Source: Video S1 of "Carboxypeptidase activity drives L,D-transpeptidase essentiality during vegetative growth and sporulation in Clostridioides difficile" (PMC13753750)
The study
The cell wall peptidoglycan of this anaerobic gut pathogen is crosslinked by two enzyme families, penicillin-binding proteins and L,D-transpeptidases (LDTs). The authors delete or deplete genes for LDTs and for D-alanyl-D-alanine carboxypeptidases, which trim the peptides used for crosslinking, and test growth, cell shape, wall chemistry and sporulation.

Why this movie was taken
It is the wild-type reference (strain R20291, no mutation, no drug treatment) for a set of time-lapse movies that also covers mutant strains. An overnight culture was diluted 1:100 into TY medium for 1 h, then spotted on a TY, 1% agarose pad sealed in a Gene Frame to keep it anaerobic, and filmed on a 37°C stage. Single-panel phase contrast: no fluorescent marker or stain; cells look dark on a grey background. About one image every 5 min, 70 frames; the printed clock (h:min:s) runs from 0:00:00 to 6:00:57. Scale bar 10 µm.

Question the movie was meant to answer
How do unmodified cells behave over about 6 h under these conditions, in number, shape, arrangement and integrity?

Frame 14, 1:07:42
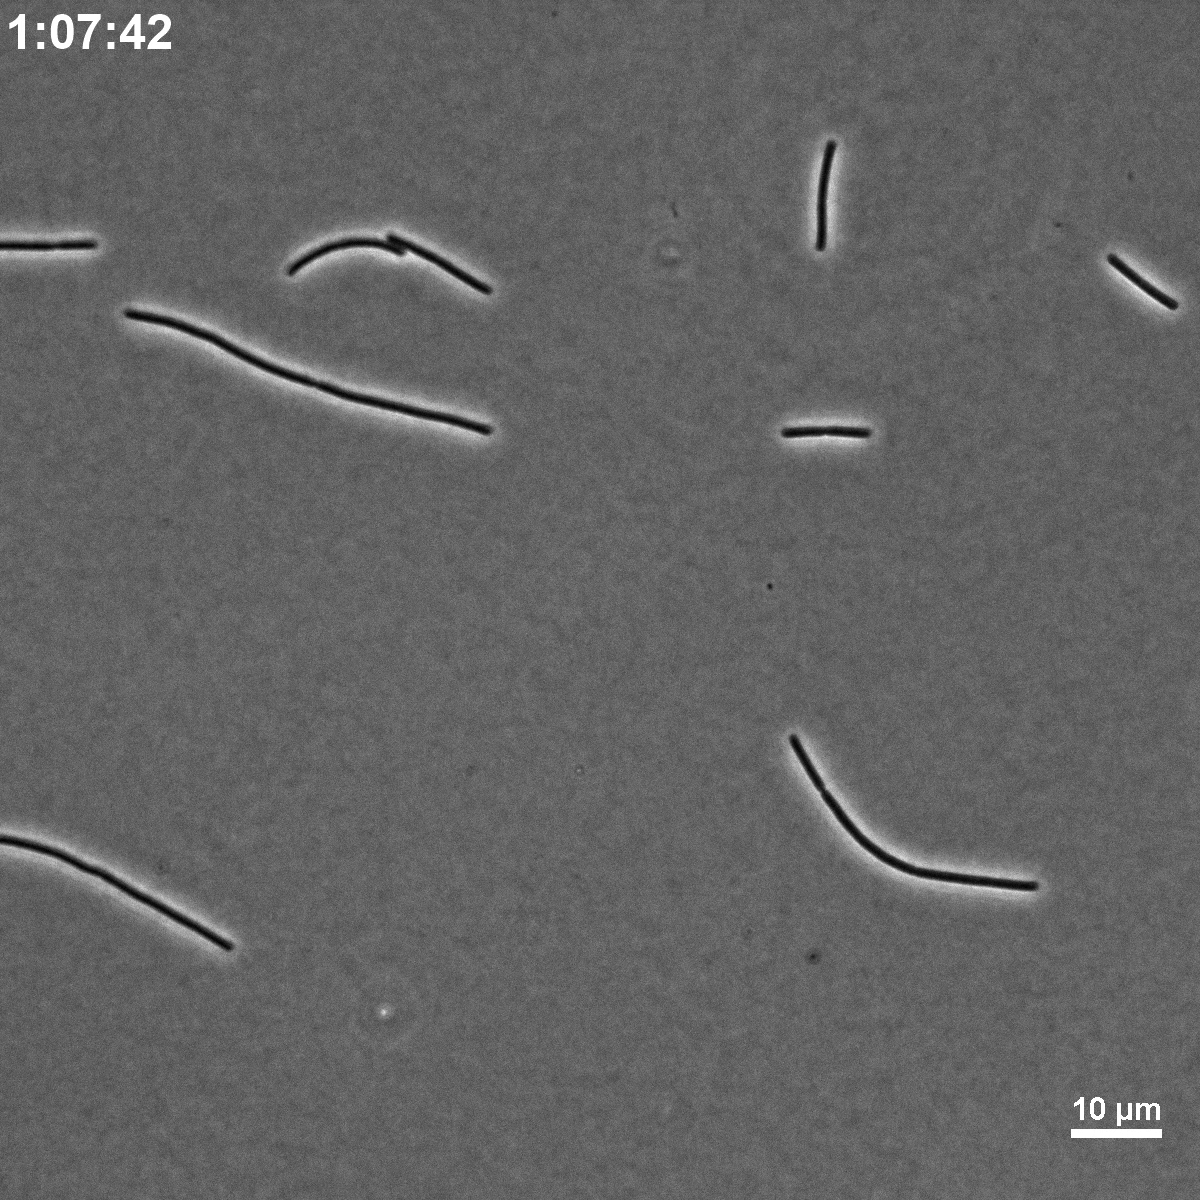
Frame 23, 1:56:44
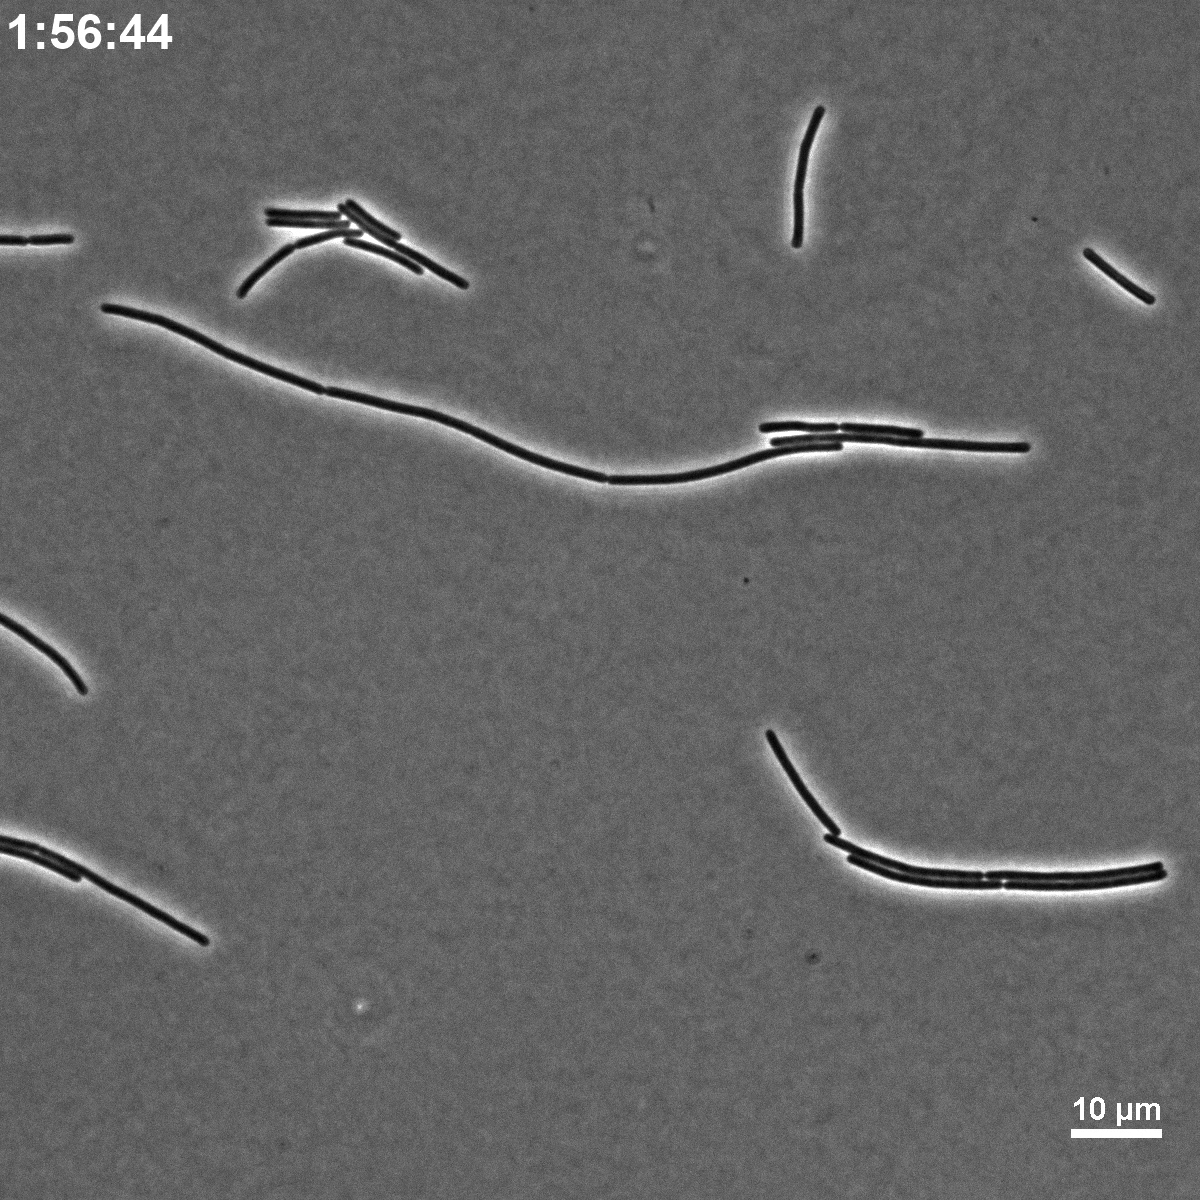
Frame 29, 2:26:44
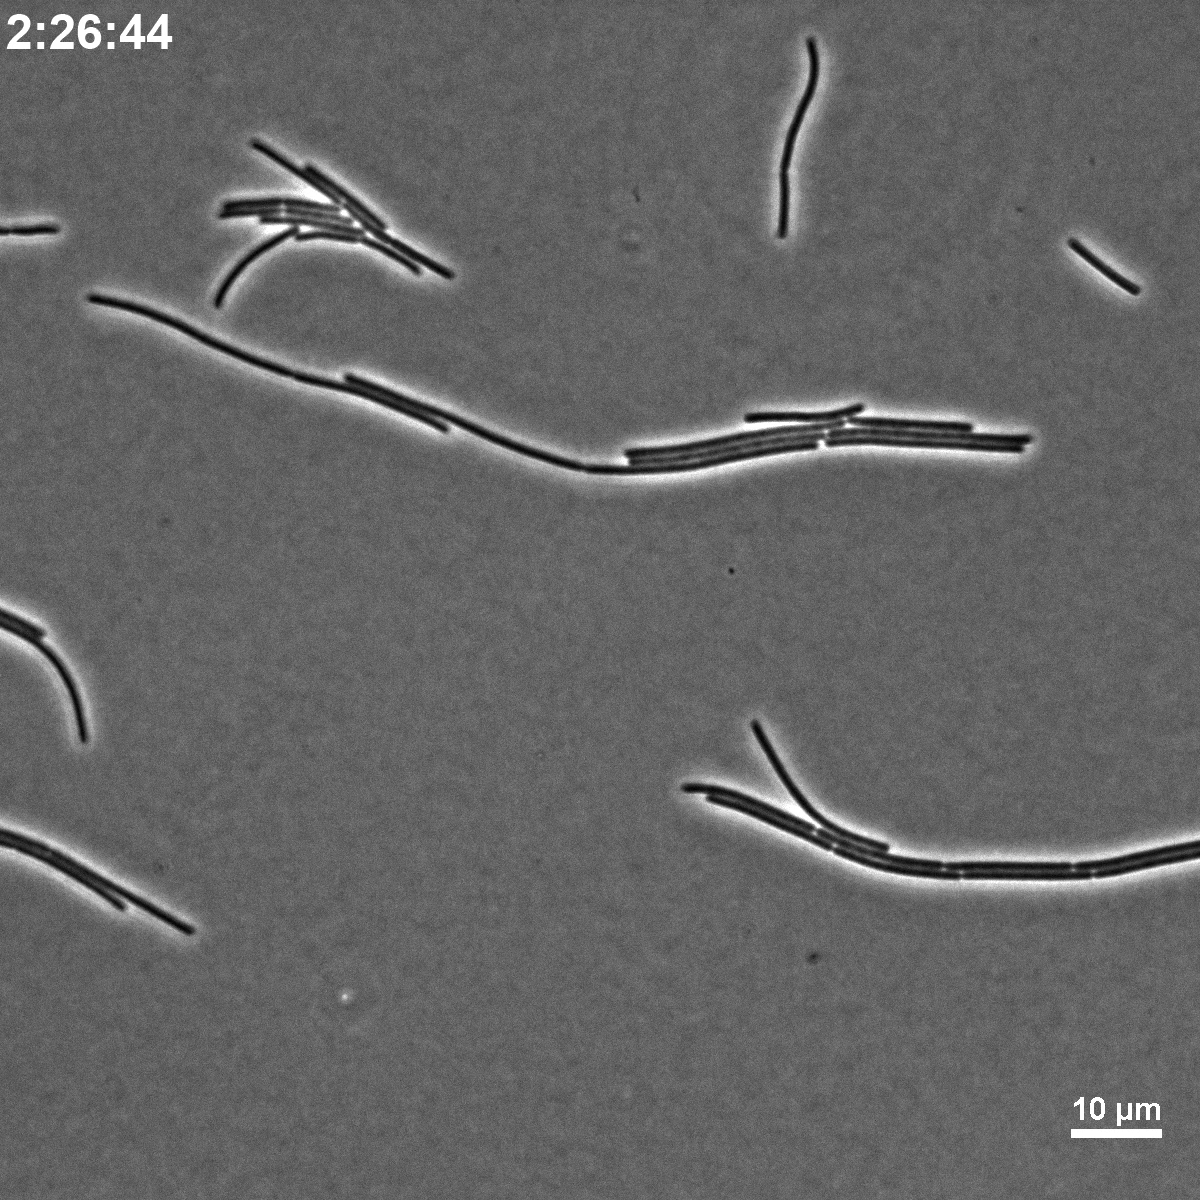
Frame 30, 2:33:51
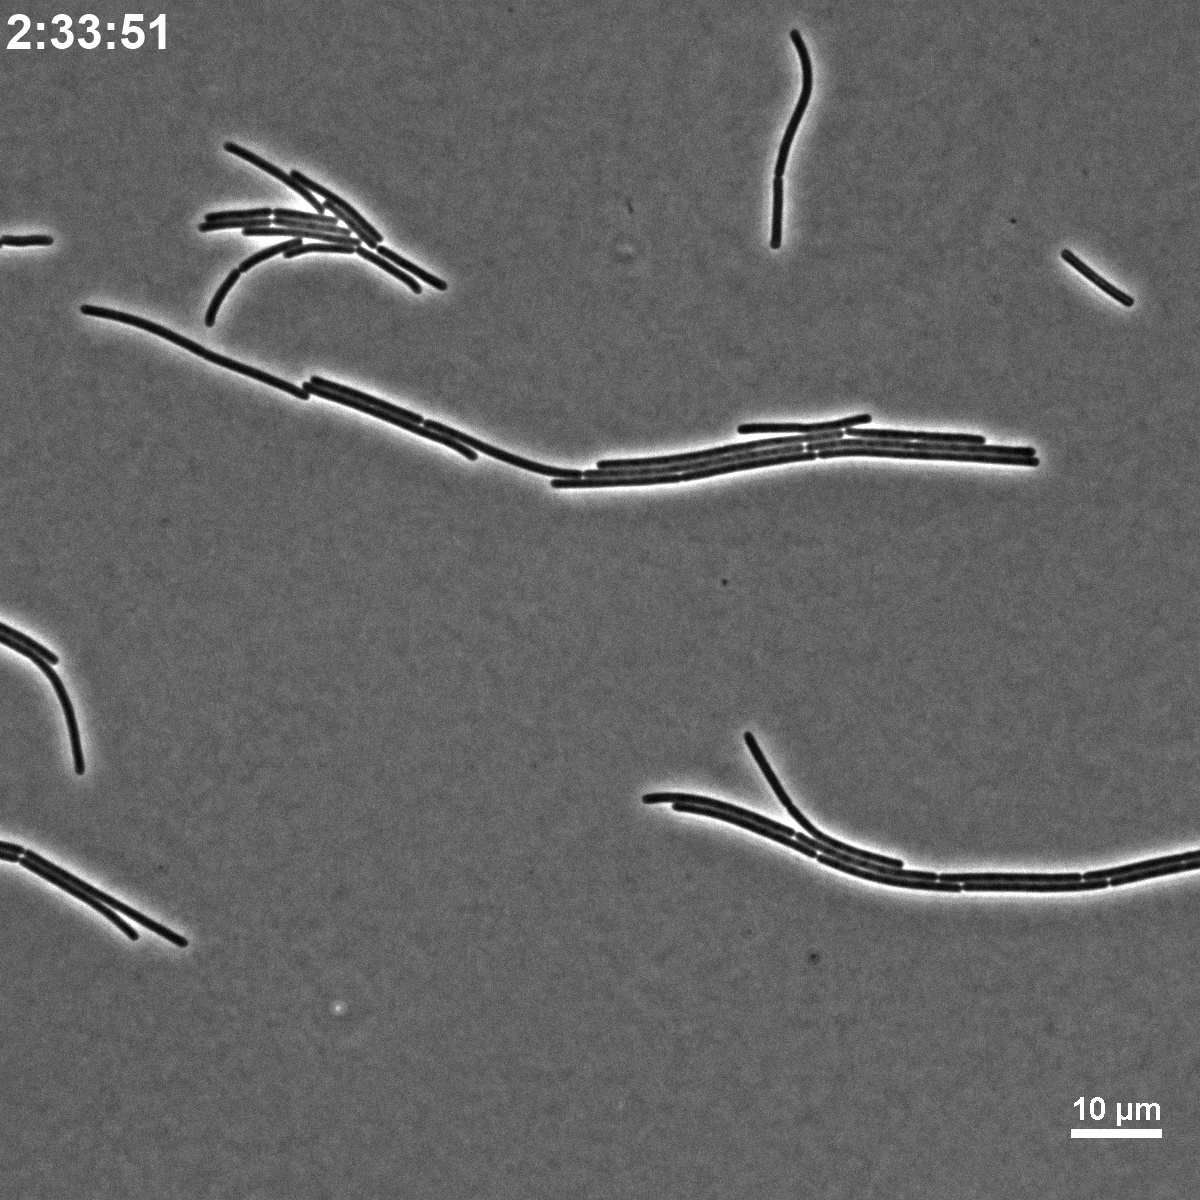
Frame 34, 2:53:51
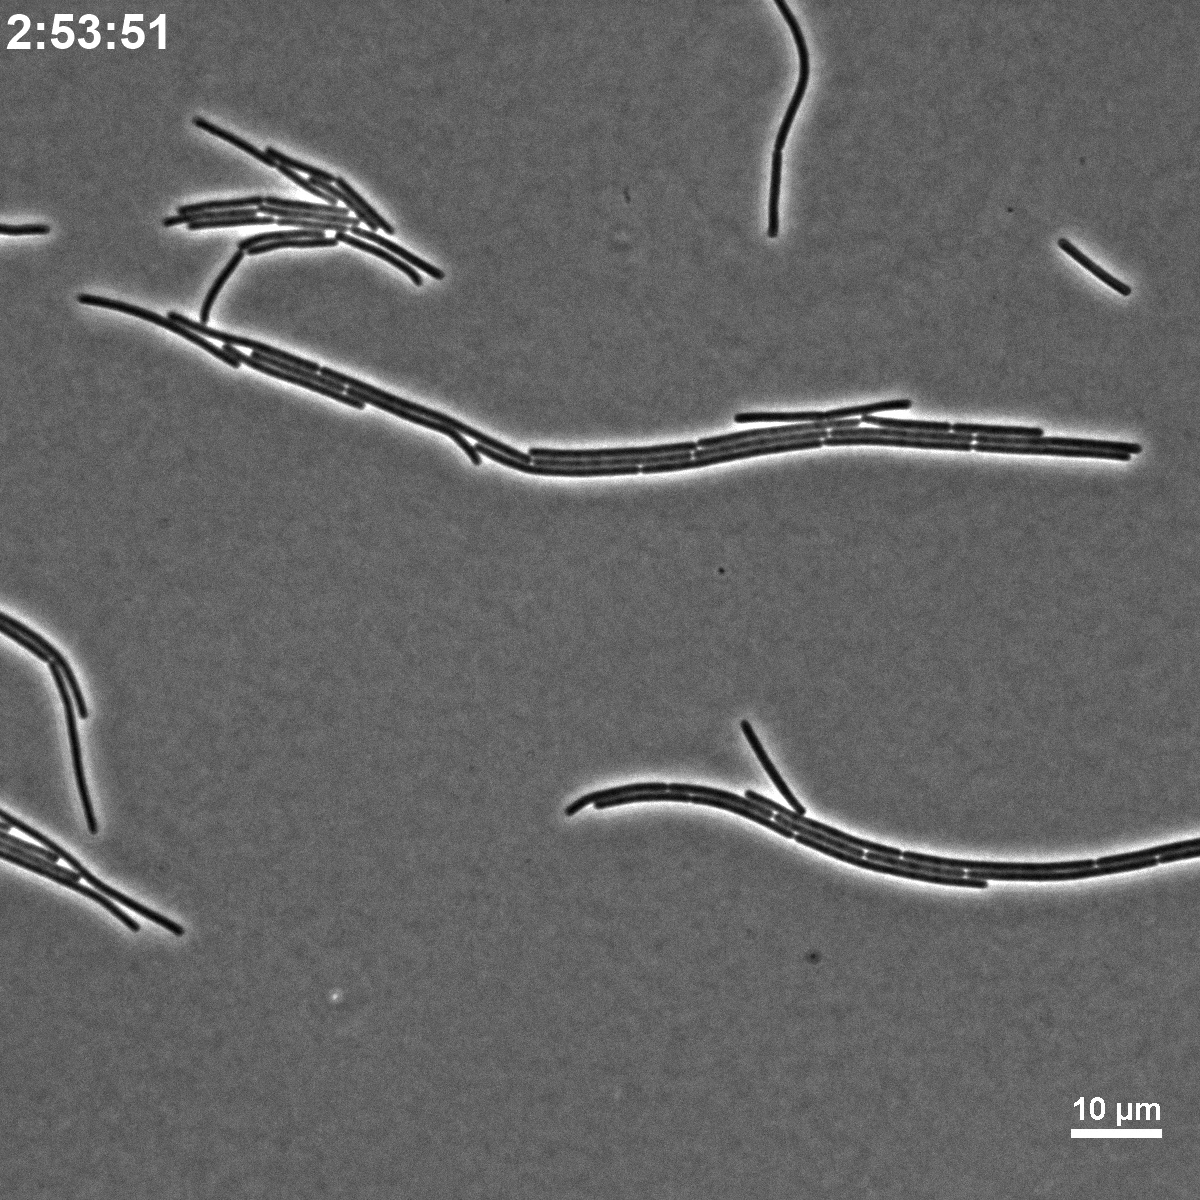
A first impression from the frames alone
Adjacent founders of one strain follow different programmes: a long linked chain or a pack of short separated cells. Seen: by 1:57 the curved rod is a chain about 112 µm long with 25-33 µm segments, while its neighbour has made about eight separated cells of roughly 8 µm, although both began elongating early on the same pad. Established: R20291 is known from other work to phase-vary a signalling system (CmrRST) linked to rough colonies and chaining, and to vary flagellar expression. Inference: the two founders may have been in different heritable states, or differed in when septation resumed after stationary phase. The later shortening of chain cells toward about 8 µm favours a temporary delay but does not exclude a switch. For this study, such variation inside wild type could blur comparison with mutants.

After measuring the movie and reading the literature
Neighbouring founders divide at very different lengths
On one pad, two wild-type C. difficile cells grew at nearly the same speed, but one lineage showed its early cell boundaries only at about 35-42 µm while its neighbour showed them at about 12-17 µm; the gap shrank over the next hours.

What could not be tested comes first. There is no second wild-type movie, no membrane dye and no readout of the cmr switch, so the cause stays open, and the strong statements concern one pair of lineages.

Two wild-type C. difficile founders took visibly different courses. At 1:57 the curved founder was a line about 112 µm long in four pieces of 26-32 µm; its neighbour was eight cells of 6.5-9 µm. Their growth hardly differed: length doubled every 37 and 43 min. What differed was the length at which a boundary became visible: 35-42 µm in the 5 of 7 early splits of the long line that could be measured cleanly, and 12-17 µm in 7 of 7 of the neighbour.

Two parts of the first reading need correcting. The long line is not a stable linked chain: one of three junctions had broken by 1:57 and others slid apart within half an hour. Nor are there two clean classes: of four active founders, two lie between, one first splitting at about 24 µm and one with pieces of 9, 20 and 22 µm. Four founders cannot prove a graded spread.

If division had merely started late, the large daughters should have caught up quickly. They did not: pieces born at 18-23 µm grew to 35-39 µm before splitting. Later the median fell from 16 µm (frame 32), with a rise to 20 at frame 36, to 8 µm (frame 70). The neighbour fell too, from about 11 to 6 µm, so some of that change is shared.

My best explanation is ordinary founder variation in division or cell separation after an overnight culture, with a carry-over that fades (about 60%, inferred). A CmrRST switch is possible but less likely: it lengthens and chains R20291 cells and is heritable, but this strain is mostly OFF in liquid, and this line recovered within hours. Hidden septa are not excluded; membrane dye has shown septa that phase segmentation missed.

No such lineage was found among 9 dacAC and 4 dacAC ldt founders, but these are mutants. The source text says only that wild type grew without lysis. Its Fig 3 could not be opened; Fig S2 shows only short rods and pairs in minimal medium. Long and short cells within this strain are known; following one lineage as the excess is carried and lost is the only possibly new part.

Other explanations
1) cmr-ON founder (about 15%). For: R20291 phase-varies CmrRST; ON gives long, chained cells. Against: R20291 mostly OFF in liquid; morphotype is generally stable on passage, this line shortened within 4 h; CmrT expression gives asymmetric septa, this first junction is mid-cell; ends slide apart. The off-centre junction was in another founder (lower right). Switching back not excluded; no readout.
2) Hidden septa, only separation late (about 15% as sole cause; overlaps the best explanation). For: phase segmentation read C. difficile chains as single cells where FM4-64 showed septa; visible rounds bunch in frames 25-32. Against: no regular dips above noise before junctions, and no peak at prominence 8 in segment 1 at frames 24-25; both are weak tests, since unpinched septa need not show.
3) Founder size or bending (about 5%): explains line versus pack shape, not 28 versus 8 µm pieces.
4) Damage or mutation (about 5%): against, fast growth, no lysis seen, recovery.

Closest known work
Nearest: PMC6837544 (opened): cells from rough (cmr-ON) R20291 are longer (7.4 vs 4.1 µm by SEM) and chained; heritable. Same: long versus short cells within one strain. Differs: populations, no lineages followed, no shortening over hours.
PMC12140426 (opened): source of the imaging method; R20291 mean chain length 11.7 ± 3.2 µm, 1.88 doublings/h; Clade 5 chains tied to cmr-ON; FM4-64 septa. Our line is far above that mean; no per-founder division length in the passages read.
PMC12694794 (opened): CmrT/MrpAB disturb division and lengthen cells.
Not opened, search openings only: PMC4822139, PMC8858994 (E. coli cells resume growth at different times); PMC6018433, PMC6813450 (size control in other bacteria).
What is left as new: one lineage followed over several rounds, with a large splitting length carried and then lost.

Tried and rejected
Component segmentation of packed cells merged neighbours; discarded. Ridge tracing joined end-to-end cells at frame 23, so enlarged frames and traced paths were used. Single-frame junction test fired on noise at frame 1; requiring persistence helped but still fires at frame 1 in slow founders. Tracing of segments 3 and 4 crosses adjacent cells: not counted. Search for hidden constrictions: noise level, no conclusion. Two clean classes: not supported. Growth speed as cause: rejected (37 vs 43 min). My first draft gave the neighbour's splitting length as about 16 µm throughout; a check corrects this to 12-17 µm.

